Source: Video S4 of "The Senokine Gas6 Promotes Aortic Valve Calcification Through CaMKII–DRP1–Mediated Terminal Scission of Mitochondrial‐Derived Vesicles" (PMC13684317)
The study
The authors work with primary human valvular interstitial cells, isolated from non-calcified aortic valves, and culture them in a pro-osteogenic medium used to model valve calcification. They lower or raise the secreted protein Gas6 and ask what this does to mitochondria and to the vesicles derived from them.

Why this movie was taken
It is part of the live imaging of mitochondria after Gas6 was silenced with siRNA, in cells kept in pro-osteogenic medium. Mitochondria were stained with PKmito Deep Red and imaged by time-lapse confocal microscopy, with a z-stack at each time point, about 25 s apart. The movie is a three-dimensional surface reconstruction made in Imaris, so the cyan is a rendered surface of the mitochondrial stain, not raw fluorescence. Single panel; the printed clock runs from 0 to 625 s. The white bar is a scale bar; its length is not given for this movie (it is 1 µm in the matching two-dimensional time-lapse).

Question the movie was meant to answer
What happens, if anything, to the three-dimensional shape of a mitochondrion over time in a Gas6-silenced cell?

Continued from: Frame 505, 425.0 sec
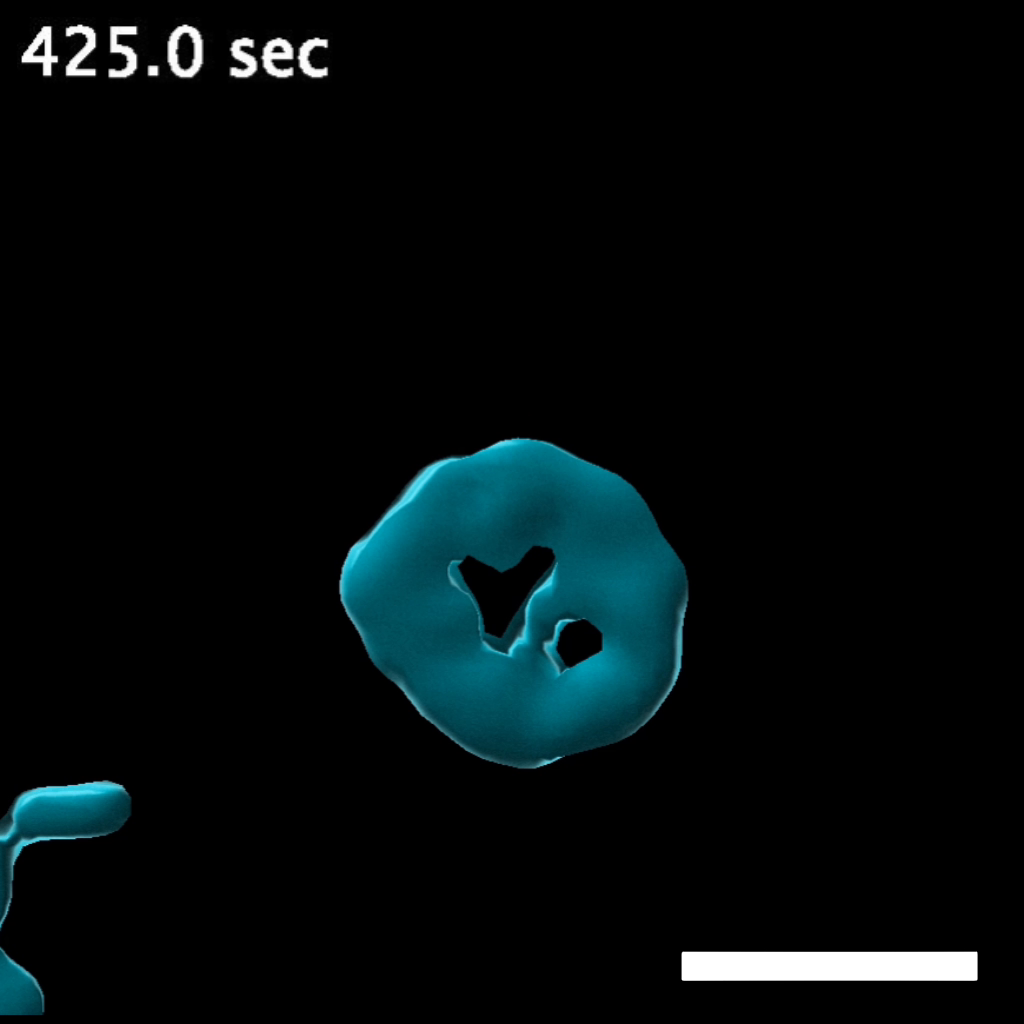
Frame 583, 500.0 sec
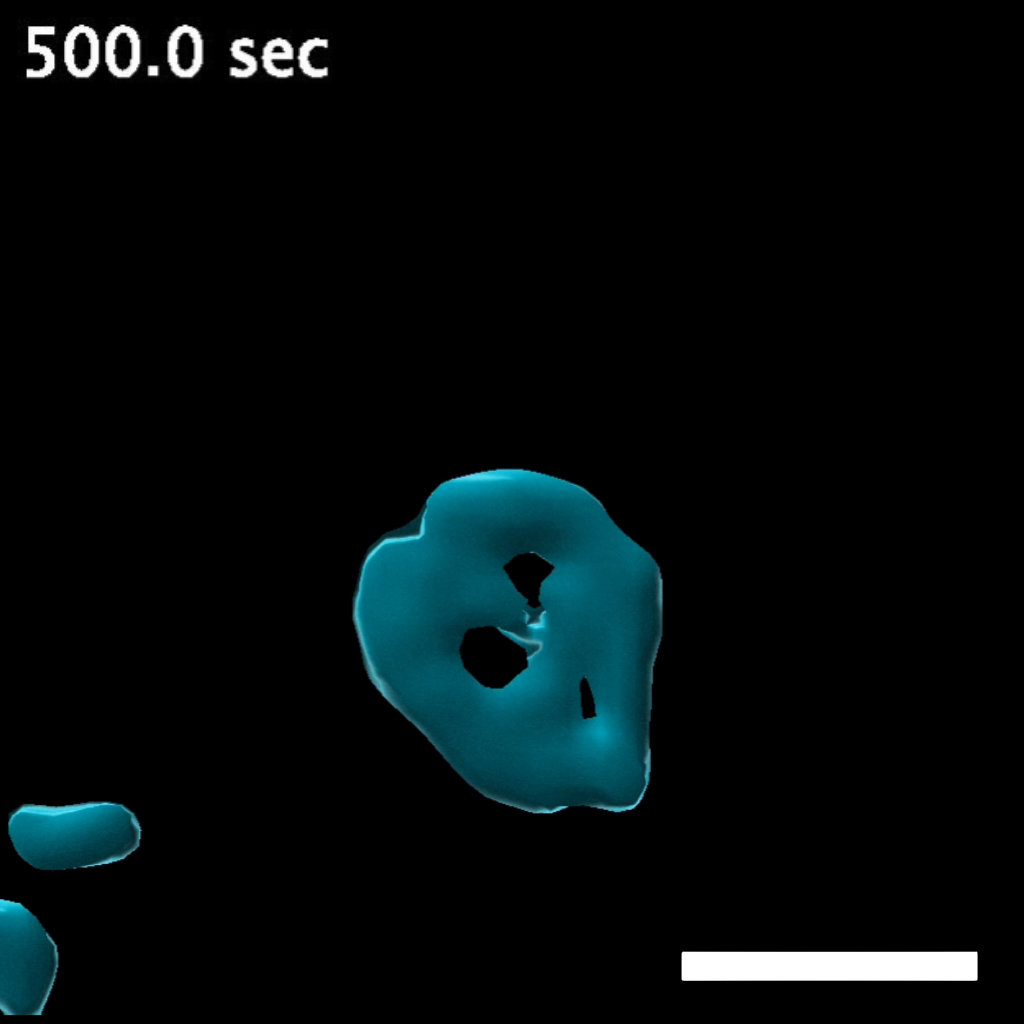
The main mitochondrion stays compact and undivided while the material across its centre rearranges. By 450 s its large opening has shrunk while the second has widened, and the body draws out away from the crown. By 500 s there are three openings: two flank a thin, ragged bridge, and a slit lies beside a straightened flank that ends in a blunt corner. In the matching two-dimensional time-lapse the first of these shapes has one open, dark centre and the second only a faint web across it, both inside a brighter rim. This favours a ring with thin or faint material in its middle over a perforated plate, and means that openings changing this quickly are not fixed pores. The web could be inner membrane pressed between curled arms, or stain lying above or below the ring.

A sharp step has returned on the outer edge beside the crown, at the site of the earlier notch, perhaps an overlapping end or partly opening seam. The ring's outline is no larger overall, so swelling is still not evident.

The neighbour's rod is still attached at 450 s but separate by 500 s, now fully in view at about 0.45 bar. Scission at the thin neck is plausible, but its earlier separation reversed, and a fine tether could be unresolved.

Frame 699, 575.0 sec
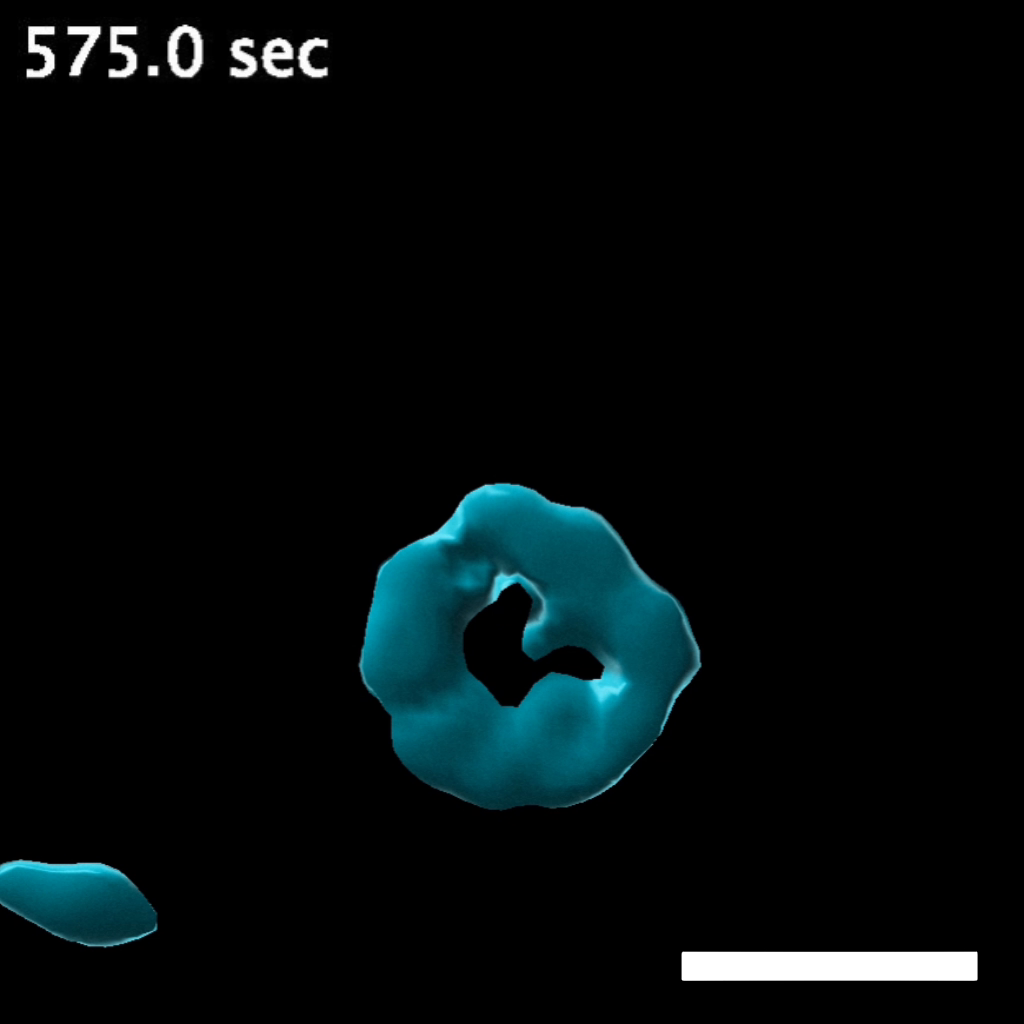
The main mitochondrion opens at its centre and perhaps at its seam, still in one piece. By 525 s the thin, ragged centre has gone and its openings have merged into one broad hole, with a blunt lobe projecting inward from one flank. At the same moment the step beside the crown deepens into a bay in the outer edge, and in the matching two-dimensional time-lapse the rim is broken there, like a C. By 550 s the rim is continuous again in both views; by 575 s the surface is closed but creased there, while the two-dimensional view again shows a gap. The ring's ends may be meeting and parting, which would suit close contact or a weak join better than finished fusion, but that stretch of rim could also tilt out of focus.

Inside the hole, a slender curved strand encloses a second opening at 550 s, and only a short inward knob remains at 575 s. It may be an arm end drawing back, or thin material flickering around the surface threshold. The span falls slightly, from about 1.25 to 1.2 bars at its longest, so swelling is not evident.

The neighbour's rod stays separate from the larger body through 550 s, but the edge already cuts it from 525 s, so a connection outside the view would be missed and scission is not strengthened.

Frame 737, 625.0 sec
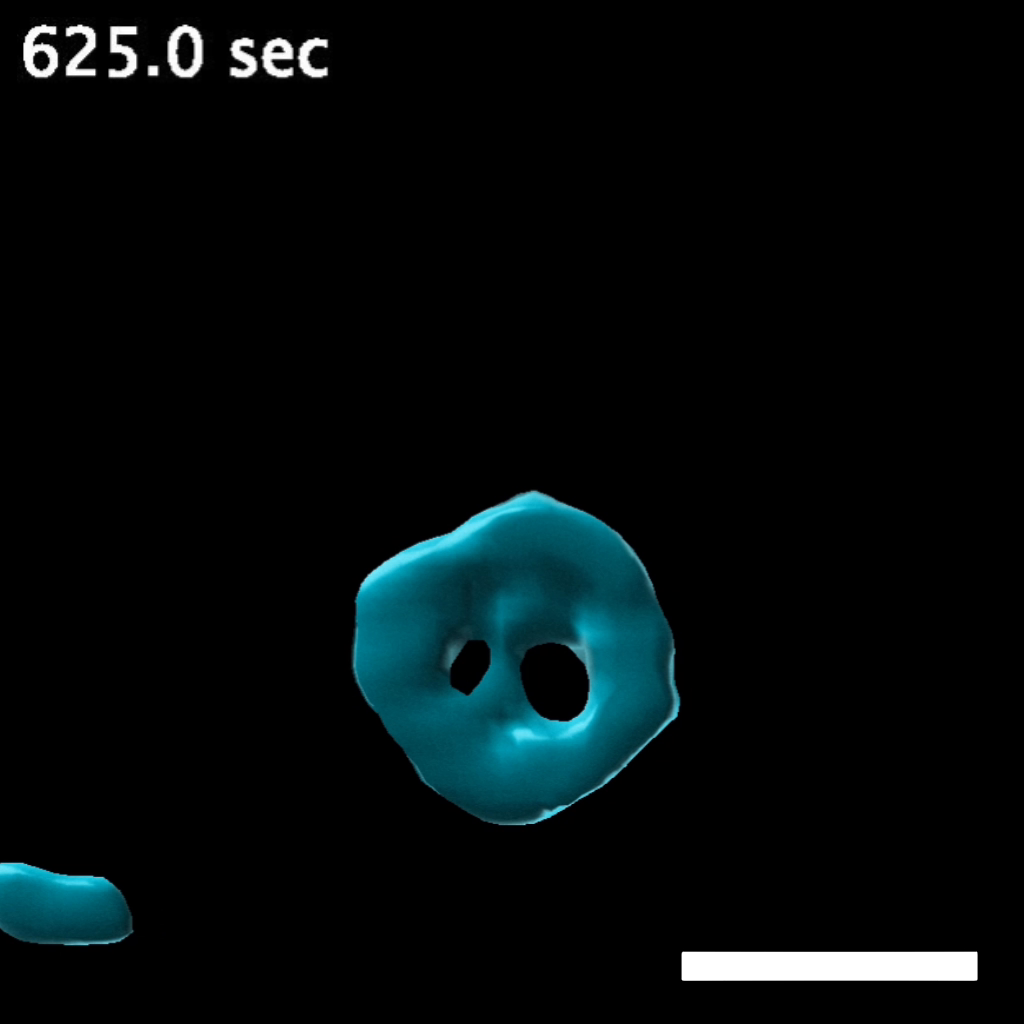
The main mitochondrion ends as a compact, ring-like body, still whole, with its outer rim closed and a bridge across its centre. The smooth bridge spans the former hole, leaving a round opening and a smaller one beside it, with about a quarter less open area than at 575 s. The inward knob may have extended and met the opposite rim, or faint inner-membrane signal may have crossed the surface threshold: in the matching two-dimensional time-lapse this shape has a single open centre, with a knob that does not cross it. The bridge is therefore weak evidence for real membrane, and the ring remains the better reading. The outer contour smooths beside the crown, where that view also shows the rim rejoined, although dimmer than elsewhere. The span stays near 1.1 bars, so remodelling is mainly internal, without evident swelling.

Overall, this mitochondrion changed from tubule to donut without visible division or shedding. Gas6 silencing did not prevent that change, but without a control here Gas6 loss cannot be assigned as its cause. The neighbour's rod recedes past the edge of view, leaving its scission unresolved.

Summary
In other cells, mitochondrial form reflects a balance of motor pulling, tethering, fusion and Drp1-driven fission. Here, in a Gas6-silenced valvular interstitial cell in pro-osteogenic medium, one mitochondrion begins as an unbranched tubule about 2.7 scale bars long. It probably swings one arm into a hairpin by 125 s and unfolds by 175 s, consistent with pulling on a free arm while the other end is tethered. From 200 to 275 s it shortens to about 2.1 bars, then within one sampling step it compacts into an apparent plate (300 s). By 350 s it is a ring just over one bar across. Projected area stays within about a tenth of its starting value through this change, favouring folding over large swelling, though depth is hidden. The centre then keeps changing: several openings at 500 s, one broad hole at 525 s, two openings across a bridge at 625 s. The rim beside the crown notches, deepens into a bay at 525 s and smooths again. No division or shedding of the main mitochondrion is visible. A neighbour's small piece separates and reconnects, but the edge of view often hides it.

Shapes match one by one between this movie and 20 consecutive 25 s samples of the two-dimensional time-lapse, although the printed clock runs through 26 labels. Real elapsed time is therefore probably about 475 s, and the tubule-to-ring change about 275 s. Views held across two labels are single time points, not pauses.

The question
The mitochondrion changes from an elongated tubule into a compact ring, or donut, and does not return to a tubule by 625 s. The movie answers the question clearly for overall shape: compare 0 and 175 s (tubule), 300 s (plate-like surface), 350 s (ring) and 525 s (open ring). It answers only partly how this happens. The matching two-dimensional view shows a dim enclosed centre already at the plate stage, favouring curling into a loop, but neither view distinguishes fused ends from tightly pressed ones. Gas6 silencing did not prevent donut formation in this organelle. Whether it changes how often or how fast donuts form is untested here; the paper's control movie of vesicle release also contains a donut, but starts after it formed. Stress is possible but not measured, and osteoblasts make donuts during normal maturation (PMC11371665).

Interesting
1. The join may be incomplete. From the ring stage on, the rim is often dimmest beside the crown, and in the two-dimensional view it breaks there twice and rejoins. I am moderately sure of the weak site, but not that it opens, because tilt out of focus would look alike. Photoactivating matrix GFP on one side would show whether contents cross the seam; mitofusin or OPA1 knockdown would test whether fusion is needed.

2. The openings split, merge and return, while the two-dimensional view shows a bright rim around a dark or faint centre. I think most bridges are faint signal crossing the surface threshold, with some real strands or knobs inside the ring. Raw z-stacks, an outer-membrane marker and correlative electron microscopy would separate these.

3. In the two-dimensional view the ring dims strongly, while parts of the neighbour stay near full brightness, so bleaching alone is an unlikely cause. Thinning, tilt or dye loss could explain it. A related PKmito dye is partly released on uncoupling but is not a reliable live potential gauge (PMC9907107), so a ratiometric potential probe is needed.

4. The neighbour's rod, about 0.45 bar long, seems to detach, reattach and detach again. My confidence in scission is low: faint stain bridges one apparent gap, and in the paper's other silenced-cell movie a bud's tether fades from view and returns. A wider field with labelled Drp1 and outer membrane would test it.

